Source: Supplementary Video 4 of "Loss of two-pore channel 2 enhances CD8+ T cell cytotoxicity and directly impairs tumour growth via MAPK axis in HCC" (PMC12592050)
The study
The authors compare liver cancer cells that are wild type or lack one of two endolysosomal ion channels, TPC2 or TRPML1 (ML1), and examine lysosomes, growth and immune recognition.

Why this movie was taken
It is the wild-type example for RIL175, a mouse hepatocellular carcinoma line. Cells were given silica microparticles carrying a pH-sensitive dye (FITC) and a reference dye (RBITC), and the FITC/RBITC ratio was calibrated to pH. Single panel: greyscale view of the cells, with one tracked particle and its trajectory overlaid, colour-coded by local pH (cyan = neutral, magenta = acidic). Confocal time-lapse at 37 °C and 5% CO2; experiments ran for 15 h, but the frame interval and the exact span of this clip are not stated. 54 frames, no clock. Scale bar 5 µm.

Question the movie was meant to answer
How does a single particle move in wild-type cells, and does the pH around it change over time?

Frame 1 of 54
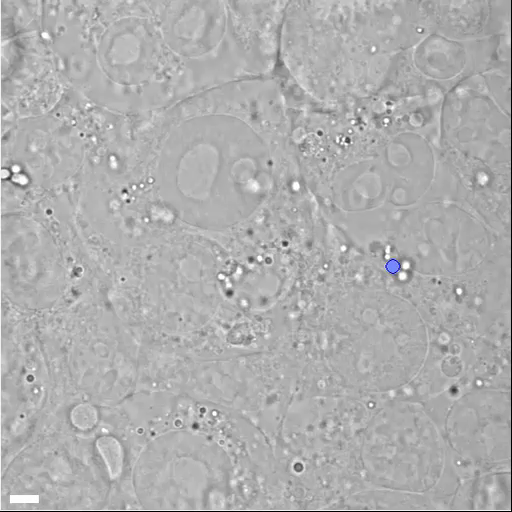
These mouse liver cancer cells form a packed sheet, and the question is what their endolysosomal system does with a swallowed silica particle. In other cells, plasma membrane wraps such cargo into a vacuole, which fuses with endosomes and lysosomes while the V-ATPase pumps in protons. Dynein and kinesin haul these compartments along microtubules, so position and acidity can change together. TPC2 and TRPML1 release cations, including calcium, from endolysosomes and influence their fusion and trafficking; both channels should be present in this wild-type reference. FITC dims as pH falls while RBITC serves as the reference, so their ratio reports pH right at the particle.

Most cells look intact and biosynthetically active, with smooth-edged nuclei, the largest about 20 µm across, holding large nucleoli typical of heavy ribosome production. One cell beyond the largest nucleus is instead rounded, sharply outlined and without a nuclear outline, so it is probably in mitosis. The tracked particle lies in a strip between neighbouring nuclei and reads about halfway between neutral and acidic. The two bright round bodies touching it are also silica particles with similar readouts, as the multi-particle clip of this same field shows; other granules cannot be told apart by transmitted light. The trio is therefore probably already inside partly acidified compartments, although no membrane is resolved and uptake was not seen. With no trajectory yet, its transport is unknown.

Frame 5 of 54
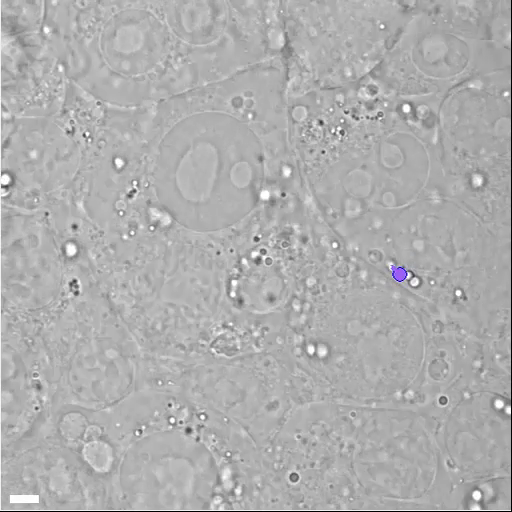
The compartment holding the particle becomes more acidic, while the particle itself moves only a little. Its FITC/RBITC readout shifts toward acidic mainly by the third frame and then levels off, as expected if V-ATPase pumping, or fusion with a more acidic endosome or lysosome, lowered the pH and proton leak then came to balance it. The movie cannot separate these routes. In the multi-particle clip of this field, the two touching silica particles acidify alongside it, so the trio may share a compartment or have been swallowed together. Acidification strengthens the case that they are inside a cell rather than trapped in the cleft between neighbours. The particle shifts roughly 2 µm along the cell border while adjacent nuclei barely move or drift the other way, which fits confined movement with occasional motor pulls better than a sustained run. Acidification here did not require long-range transport.

A cell two cells away probably enters mitosis. A pale, round nucleolus and a faint nuclear rim, visible in frame 1, vanish by the third frame, and worm-like threads spread through the same area, as expected when chromosomes condense and the nuclear envelope breaks down.

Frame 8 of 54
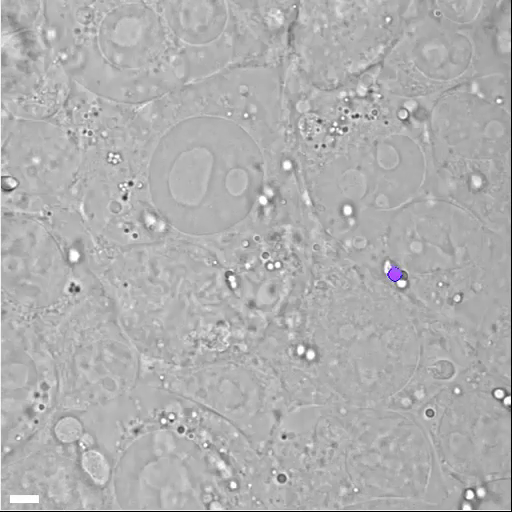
The particle's compartment stays parked while its lumen drifts slightly below the acidity it had reached. The readout edges toward acidic, less than in the first few frames, so proton pumping is probably now nearly balanced by leak and buffering, with a slow residual fall as the compartment matures. The particle's net shift is only about 0.8 µm, and nearby nuclei move by a similar amount in the same direction, so most of it is cell or sheet drift rather than motor transport. Its surroundings are less static: one of the two neighbouring silica particles comes from about 3 to 2 µm away, packing the group more tightly. Tethering, fusion or crowding could each bring them together; no membranes are resolved. Docking among neighbours, cytoskeletal caging or balanced opposing motors could hold the group.

The cell two cells away remains full of thread-like chromosomes and still shows no nucleus, consistent with prometaphase. Its margin begins to arc more smoothly, probably as the mitotic cortex tightens.

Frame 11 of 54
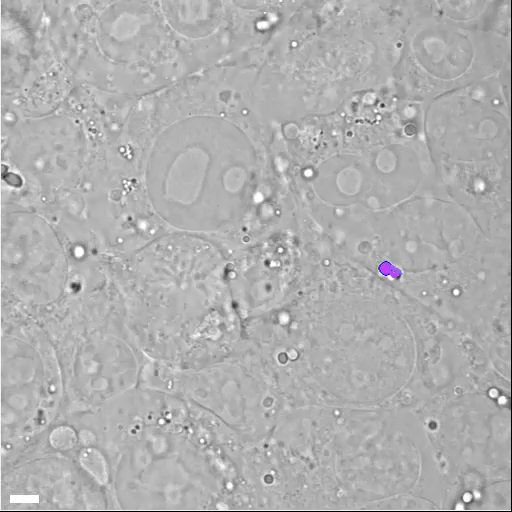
The cell two cells away from the particle reaches prometaphase or metaphase. Its chromosomes, visible without a label, fan out like petals around a clear centre, where spindle microtubules exclude granules, and its margin rounds up as the mitotic cortex tightens. Meanwhile the rounded cell beyond the largest nucleus flattens and shows a chromatin-textured mass in clear cytoplasm, so it is probably leaving mitosis; any sister lies outside the field.

The particle's compartment acidifies slightly further, then shifts a short way. The readout edges toward acidic one frame before most of the displacement and then holds. The particle travels about 2 µm, mostly in one step, while the adjacent nucleus drifts about 1 µm. A brief motor pull or a turning over of the silica cluster would fit; the marker hides one neighbour, so a tracking jump is also possible.

Another refractile body travels about 6 µm in one step toward a neighbouring nucleus, then slows. The multi-particle clip shows it is also silica, nearer neutral than the tracked particle before this run and more acidic after it. Cargo of this size can therefore move far; local tethering or crowding probably restrains the tracked particle.

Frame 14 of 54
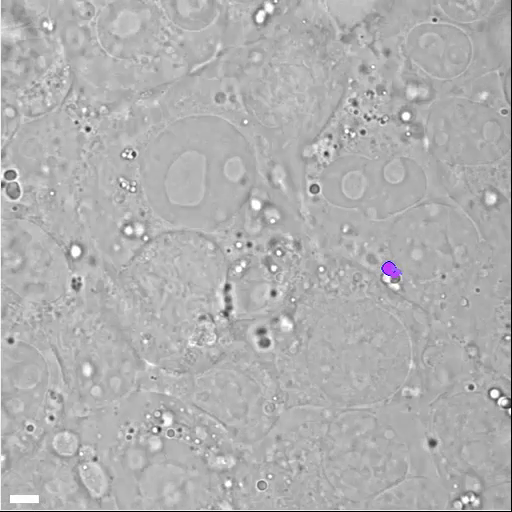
The dividing cell's chromosomes turn from a radial fan into a loose band across mid-cell, probably the metaphase plate seen more nearly side-on, while its body stays rounded and about 24 µm long. In the cell beyond the largest nucleus, the chromatin mass spreads and a smooth rim begins to enclose it, as expected when the nuclear envelope re-forms after mitosis.

The particle's compartment stays parked at its acidic set point, so proton pumping and leak still look balanced. The readout hardly changes, and the particle shifts only about 0.5 µm, no more than the nuclei on either side. Its silica neighbours swing from lying along the cell border to lying beside it, yet remain in contact. This favours a linked cluster turning in place, probably held by shared membranes, tethers or a tight cytoskeletal cage.

The restraint again looks local. A pair beside the large nucleus below the particle, also silica in the multi-particle clip, travels about 5 µm, mostly in one step, and swings around without separating. That pair had become acidic before its long move, so even paired cargo can be hauled, or swept along by flow, after acidification.

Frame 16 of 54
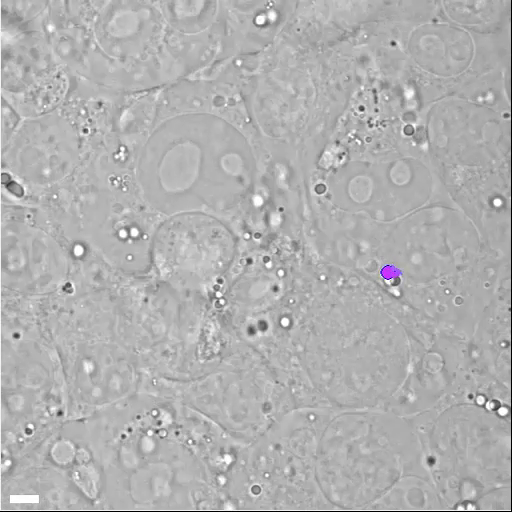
The cell two cells away from the particle separates its chromosomes and begins to divide. In the middle frame, finger-like chromosome arms on one side point back toward mid-cell, probably anaphase with the arms trailing the spindle's pull. One step later the body has lengthened from about 24 to nearly 30 µm, a rounded lobe about 14 µm across bulges against the largest nucleus, and the margin is pinched inward where the lobe meets the rest. This fits anaphase elongation followed by an actomyosin ring drawing in a furrow. Its dense granule patch lies on one side of the constriction. The lobe pushes the largest nucleus's rim inward, consistent with the outward force of mitotic cells in other tissues (PMC7423972).

The tracked compartment hardly responds. Its readout stays acidic, edging only a little further, and its roughly 0.7 µm shift matches that of the adjacent nucleus, so this is mainly cell drift. Its silica neighbours stay in contact, while the pair in another cell turns through roughly a right angle, which again points to local restraint.

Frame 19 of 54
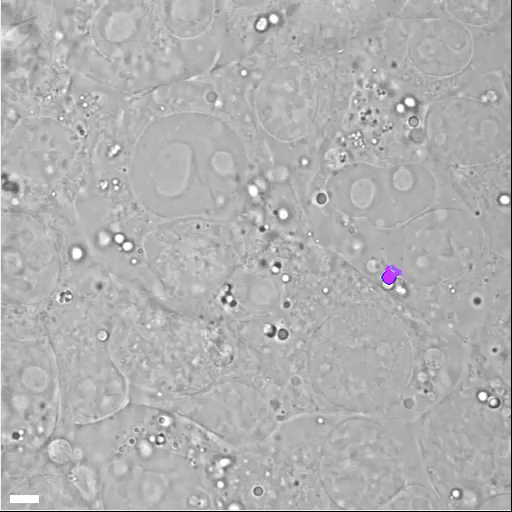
The cell two cells away from the particle completes its cleavage furrow. Within one frame the notch deepens into a cleft across the whole body, leaving two similar-sized daughters, as expected when an actomyosin ring closes. A smooth pale body about 9 µm across in the lower daughter is probably its newly gathered chromatin. Over the next two frames both daughters lose their rounded, high-contrast margins and flatten back into the sheet, probably as cortical tension falls and adhesions re-form. The lower daughter keeps the dense granule patch, so this cargo was not shared evenly. Neither shows a lasting nuclear outline yet, and no midbody is resolved, so final abscission is unknown.

In the largest nucleus, whose rim the upper daughter has been pressing, a thin line appears between the big nucleolus and that rim. An envelope fold raised by the push would explain it.

The tracked compartment stays acidic and parked: its roughly 0.9 µm shift is no more than the adjacent nuclei drift, while its silica neighbours again swing around it. Division nearby neither dislodged it nor visibly changed its pH.

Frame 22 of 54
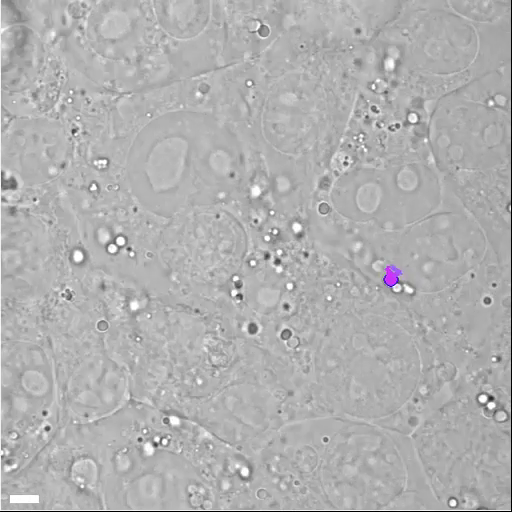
The daughters of the recent division are returning to interphase. In the upper one, a small rimmed nucleus first appears inside the cell at about 8 µm across, as expected once the nuclear envelope reseals around the chromatin. The larger curve around it, about 15 µm across, is the daughter's own margin, still rounded against the largest nucleus. The lower daughter shows a fainter, inconsistent outline. Its curved border softens as it probably relaxes into the sheet, and its granule patch stays beside the presumed nucleus, perhaps gathered near the centrosome. Distinct nucleoli are not yet evident in either.

The particle's compartment remains acidic, with no clear further shift in FITC/RBITC. It wavers and ends about 0.5 µm away, while the adjacent nuclei move roughly 1.2 µm. It is therefore not simply carried along with the nearest nuclei, suggesting local anchoring or a loose linkage within the cluster. In a nearby cell, one granule parts from a closely packed pair, closes in again, then moves about 6 µm away, so contact alone does not prove attachment.

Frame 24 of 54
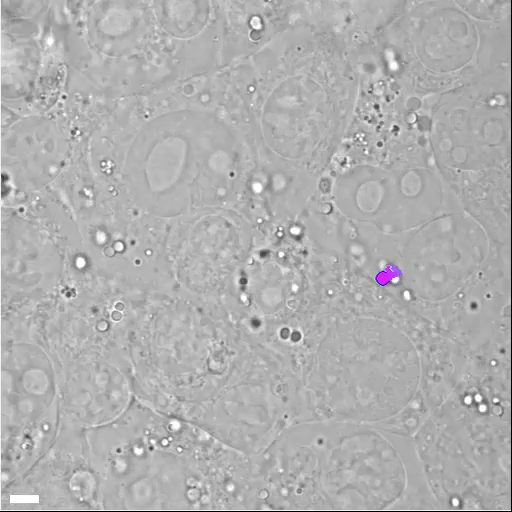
The particle's compartment makes a short move of its own and becomes a little more acidic. It travels about 1.4 µm over two similar steps, while the adjacent nucleus drifts slightly the opposite way, so cell drift cannot account for it. A brief motor pull or release from crowding would fit. Over the same steps the FITC/RBITC readout makes its clearest shift toward acidic in many frames. Fusion with a more acidic lysosome, or stronger net pumping, could cause this; the move and the shift coincide, but the movie does not link them.

The cluster also loosens: the farther refractile neighbour lags, widening its distance from the particle from about 3.6 to 5 µm, while the nearer one stays in contact. Any tether to the outer neighbour must be flexible or transient.

In the corner cell farthest from the particle, the margin becomes strongly curved and bright, then the body blurs as its granules bunch at the edge. It is probably thickening out of the focal plane, perhaps by mitotic rounding or contraction; no chromosomes are resolved. The lower daughter now shows a rounded nucleus roughly 11 µm across, and neither daughter has distinct nucleoli.

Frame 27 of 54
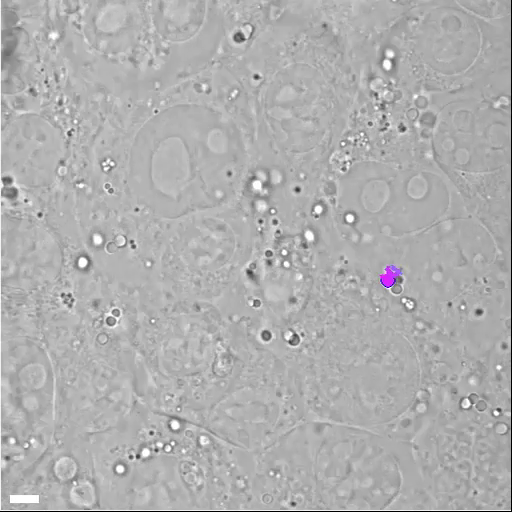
The particle's compartment makes another brief excursion but still goes nowhere. After a small shift it steps about 2 µm along the strip, then partly returns, while the two-lobed nucleus nearby hardly moves during that step. Net displacement is about 1 µm. The outer refractile neighbour makes nearly the same step at the same time and stays about 5 µm away. The loosening noted earlier has therefore not continued: the two probably share a cytoskeletal mesh or local cytoplasmic flow rather than a rigid tether. FITC/RBITC stays acidic without a clear change, so the pH balance again survives movement.

A bright granule between the particle and that nucleus instead travels roughly 5 µm toward the nuclear edge over two successive steps. This resembles motor-driven transport, though flow is possible, and shows that nearby cytoplasm is passable.

The corner cell's bright, blurred look fades within one frame, weakening the mitotic-rounding guess. The upper daughter's nucleus holds irregular pale patches, perhaps re-forming nucleoli.

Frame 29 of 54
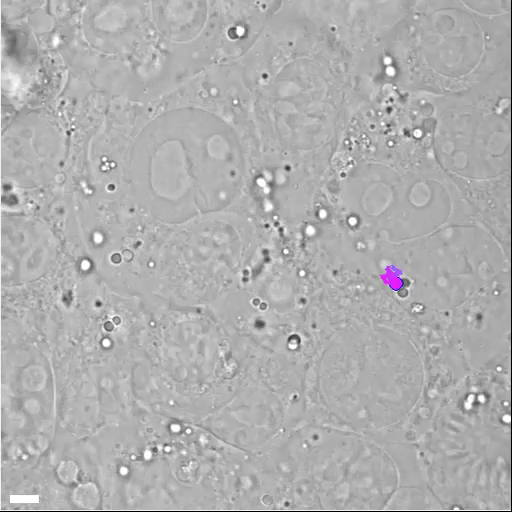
The particle's compartment makes another short move along its strip and stays acidic, so its pH balance survives this step too. It shifts about 1.7 µm, mostly in the last step, reversing the previous excursion. The two-lobed nucleus drifts roughly 1 µm in a broadly similar direction, and both the touching and outer refractile neighbours follow. Most of the movement is therefore probably shared cytoplasmic or cell drift, leaving little that needs a motor.

Beside the largest nucleus, two touching granules appear as one. Fusion is possible, but a pair near the middle of the field does the reverse, so tumbling in and out of line with the light path explains both more simply.

In the largest nucleus, a line from the big nucleolus to a notch in the nuclear rim sharpens, probably a nuclear envelope infolding, although focus could contribute. The far corner cell regains its curved margin and then its bright, blurred body, so the earlier fading was temporary; repeated contraction or delayed rounding remains possible.

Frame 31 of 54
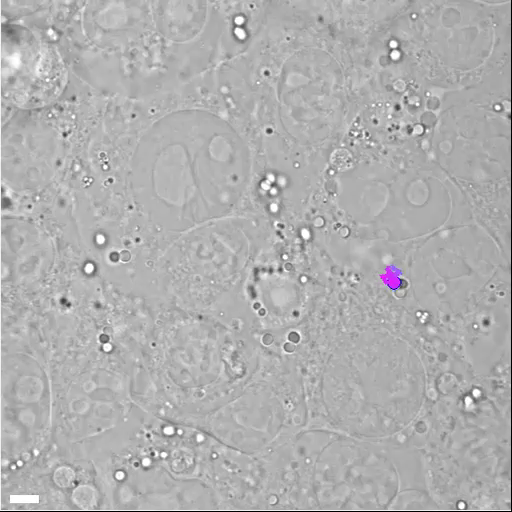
The corner cell that kept flickering in and out of view now shows a smooth, curved margin enclosing a granule-packed body roughly 15 µm tall. It has rounded up or bulged out of the sheet, as a contracting cortex would cause. Mitotic rounding regains support, but contraction or early cell death remains possible, since no chromosomes are visible.

The apparently single granule beside the largest nucleus resolves into two again, so the pair had lined up rather than fused. Below the mid-field cell, another overlapping pair swings apart side by side, and a neighbour closes in by about 3 µm. Small dark granules now line one side of a round, probably nuclear, body, which dynein-driven perinuclear gathering could explain. Beside the two-lobed nucleus, a vacuole about 4 µm across, filled with granules, becomes distinct, perhaps an autolysosome, though many objects sharpen together, so focus contributes.

The tracked compartment stays acidic and shifts only about 0.5 µm with its touching neighbours, so local restraint and pH balance persist.

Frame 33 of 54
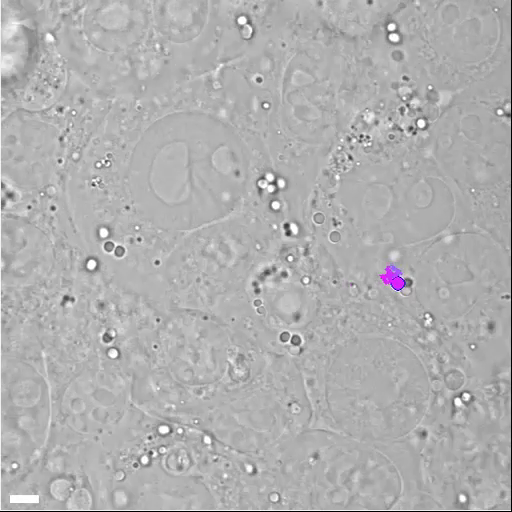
The particle's compartment stays acidic and parked: FITC/RBITC shows no clear change, and its roughly 0.7 µm shift is shared by its touching neighbours and is close to the nearby nuclear drift. No motor is needed, and proton pumping still appears balanced by leak.

Elsewhere, refractile cargo gathers. Below the mid-field cell, the approaching granule covers about 2.5 µm in one step to touch the pair, and the trio then stays together. A motor pull followed by docking would fit, as would flow. The dark granules also draw into a shorter arc beside the presumed nucleus, consistent with perinuclear gathering.

The vacuole beside the two-lobed nucleus loses its clear rim. Its granules appear strung along the nuclear edge, then bunch again, so my autolysosome guess is weaker; a loose vesicle cluster or changing focus is as likely.

In the corner cell, the granule-packed lobe shrinks while a bright dome persists beside it. Such unstable bulging favours cortical contraction or blebbing over steady mitotic rounding, though early death remains possible.

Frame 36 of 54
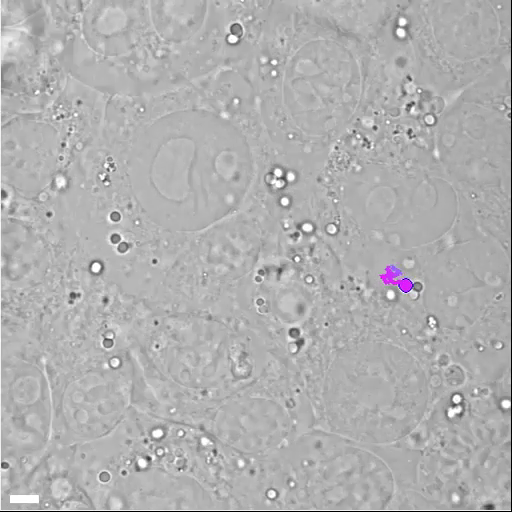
A roughly 2 µm refractile granule probably crosses the cytoplasm toward the tracked particle's cluster. It leaves a neighbour beside the two-lobed nucleus with a step of about 7 µm, slows, then moves almost 6 µm more, ending about 3 µm from the particle. Motor transport with a pause fits, though flow, or granules swapping identity between frames, is possible. Its size matches the tracked particle, so it may itself be a silica particle. If so, cargo size alone does not hold the tracked compartment in place.

That compartment creeps about 1.4 µm in small, same-direction steps with both touching neighbours. The nearby nucleus drifts about 1 µm similarly, leaving little motor movement to explain. FITC/RBITC stays acidic, so the pH balance persists.

The dark perinuclear arc compacts, then breaks up and blurs, so that gathering was temporary or partly focal. The corner cell's bulge recedes as its granules spread out, further weakening sustained mitotic rounding.

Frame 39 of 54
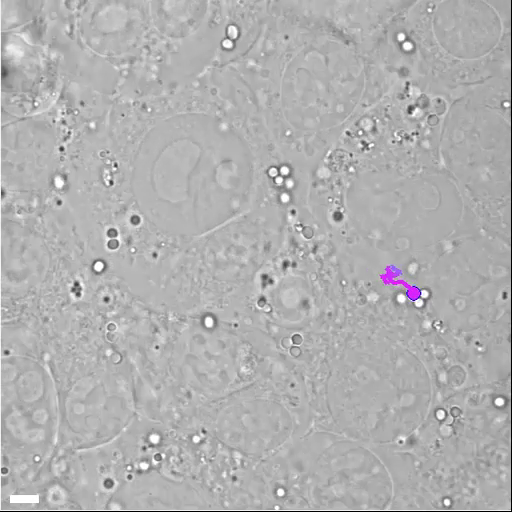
The particle's compartment is now leaving the patch it has explored since the start, so I would no longer call it simply parked. It moves about 2 µm in unequal steps, the largest first, continuing the recent creep and ending nearly 6 µm from where it began. Nearby nuclei drift roughly 1 µm or less in a similar direction, so about half or more may be its own motion, from slow motor pulling or local cytoplasmic flow. Both touching neighbours come along, suggesting shared transport or a common mesh. FITC/RBITC stays acidic, so pumping and leak remain balanced during the longer displacement.

The newly arrived granule falls behind to about 5.5 µm, then catches up to about 2.4 µm, nearly touching; attraction, flow or crowding could bring it in.

Beside the largest nucleus, a granule jumps about 3.5 µm toward it, then stops, while the pair it left only turns. This resembles a brief motor run. The dark perinuclear arc re-forms and splits again, suggesting repeated rearrangement, with focus contributing.

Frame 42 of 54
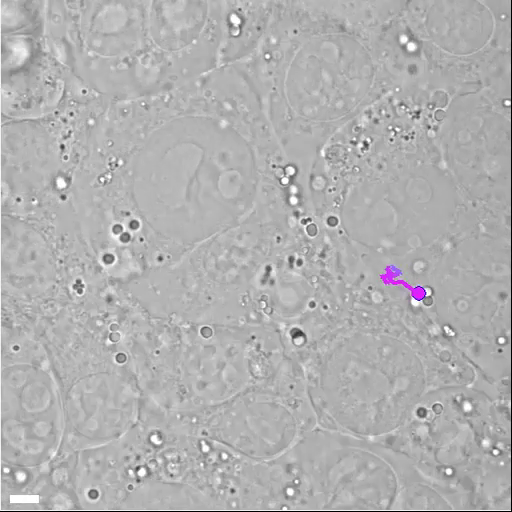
The particle's compartment slows again after its longer creep, and it stays acidic throughout, so proton pumping and leak still look balanced at the new site. It wavers and ends about 0.9 µm farther along the same path, while the nuclei above and below drift roughly 1 µm or more the other way. This small gain is therefore not nuclear drift; a weak motor pull or local flow could produce it. The newcomer now appears packed against the particle and its two neighbours, partly hidden by the marker, so arrival has progressed to apparent contact. Docking or crowding would fit, and fusion cannot be judged.

Similar gathering occurs beside the largest nucleus. A pair rotates and closes on a third granule, cutting the gap from about 4.5 to under 3 µm, while a fourth shifts about 2 µm toward them and turns from bright to dark, probably changing depth. Shared perinuclear transport is plausible. The trio below the mid-field cell instead stacks in depth, suggesting tumbling while together.

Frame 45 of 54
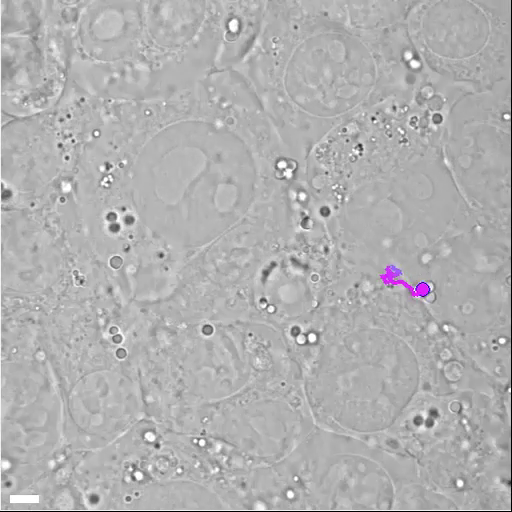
The particle's compartment stays acidic and nearly parked at its new site, so proton pumping and leak still balance. It moves about 1 µm, turning off its earlier line of travel, while the two-lobed nucleus above hardly moves and the nucleus below drifts about 1 µm the other way. Local flow, cluster rearrangement or a weak motor pull could account for this. A bright neighbour appears about 3 µm away for one frame, then returns to the particle before being lost from view, while two others stay in contact. Contact within this cluster is therefore probably looser and more reversible than stable docking.

Beside the largest nucleus, the fourth granule briefly nears the trio, then falls back to almost 6 µm as the trio moves away and turns, weakening the idea of shared perinuclear transport. The stacked trio below the mid-field cell spreads into three distinct granules, supporting tumbling rather than fusion. Dark granules again arc around the presumed nucleus nearby, so that gathering recurs.

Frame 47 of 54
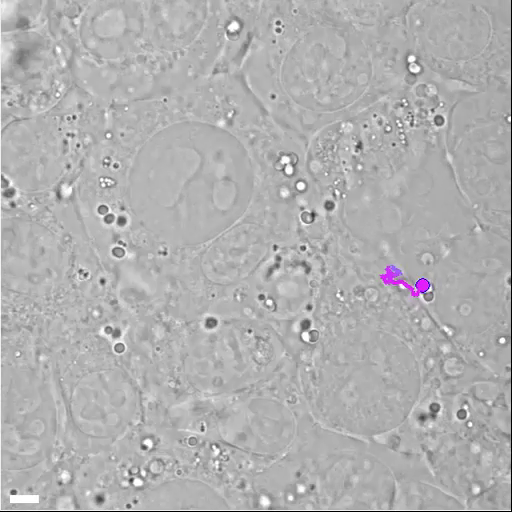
The particle's compartment stays acidic and almost parked, so proton pumping and leak still appear balanced. It shifts about 0.7 µm away from the nucleus below, which drifts about 0.5 µm sideways; local flow or a cluster rearrangement is enough to explain so small a move. One touching neighbour stays in place but turns from bright to dark, probably by changing depth. A line running from the cluster past that nucleus sharpens, probably a cell margin, which would place the compartment in thin cytoplasm near the cell edge, although focus contributes.

Other cargo rearranges without clear fusion. The trio below the mid-field cell overlaps again as its dark member shifts about 2 µm, supporting reversible tumbling. Beside the largest nucleus, a compact trio opens into a bent row, and the fourth granule does not join it. The dense dark bars around the presumed nucleus break into beads, so they are probably chains of separate granules. The oval nucleus that sharpens below the largest one belongs to the upper daughter of the earlier division, now flattened along its large neighbour and smoothly rimmed, as expected of an interphase nucleus.

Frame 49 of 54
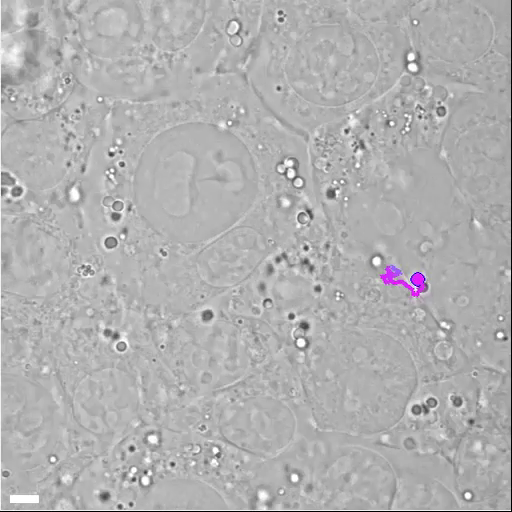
The particle's compartment stays acidic and makes a small move, mostly in the last step, back toward its earlier territory. It shifts about 1.3 µm away from the nucleus below, with its dark neighbour following, while nearby nuclei drift roughly 0.5 µm in a partly similar direction. Local flow or a weak motor pull could supply the remainder. FITC/RBITC shows no clear change, so pumping and leak still look balanced.

The bright neighbour, probably the granule that arrived earlier, leaves the cluster: after lying within about 3 µm, partly hidden by the track, it appears nearly 8 µm from the particle, after a roughly 6 µm step. A motor run or flow would fit; an identity swap is possible. Its departure supports reversible contact rather than stable docking or fusion.

Beside the largest nucleus, the bent trio straightens, then repacks into a triangle, again tumbling as separate granules. A sharp cleft inside that nucleus now meets the smaller nucleolus, consistent with the proposed envelope infolding, although focus contributes.

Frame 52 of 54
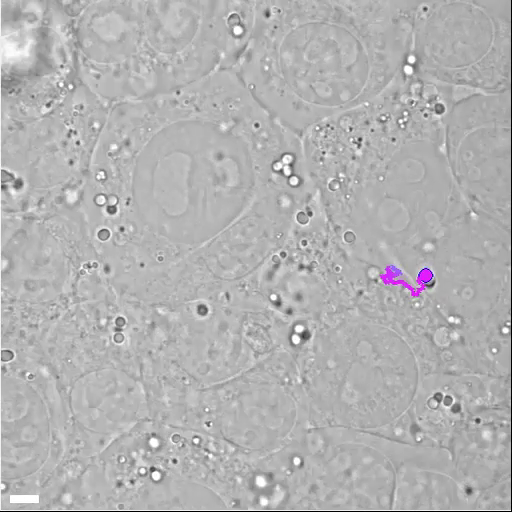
The particle's compartment keeps creeping while its lumen stays acidic, so proton pumping and leak still look balanced. It covers about 1.5 µm in small steps with its dark neighbour, while the two-lobed nucleus drifts about 1 µm in a similar direction, so only a little may be its own motion. Its path turns again and carries it back out to nearly 6 µm from its starting point.

The former bright neighbour continues outward in three same-direction steps, roughly doubling its separation to 15 µm. This persistence favours a motor run over tumbling or an identity swap, though flow remains possible. Its change from bright to ringed suggests a depth change.

Beside the nucleus below, a separate dark granule closes from about 4.5 to 2 µm and joins a chain of three without visibly merging, suggesting docking or crowding. The cleft in the largest nucleus fades from view, leaving only faint lines, so the envelope infolding remains unconfirmed.

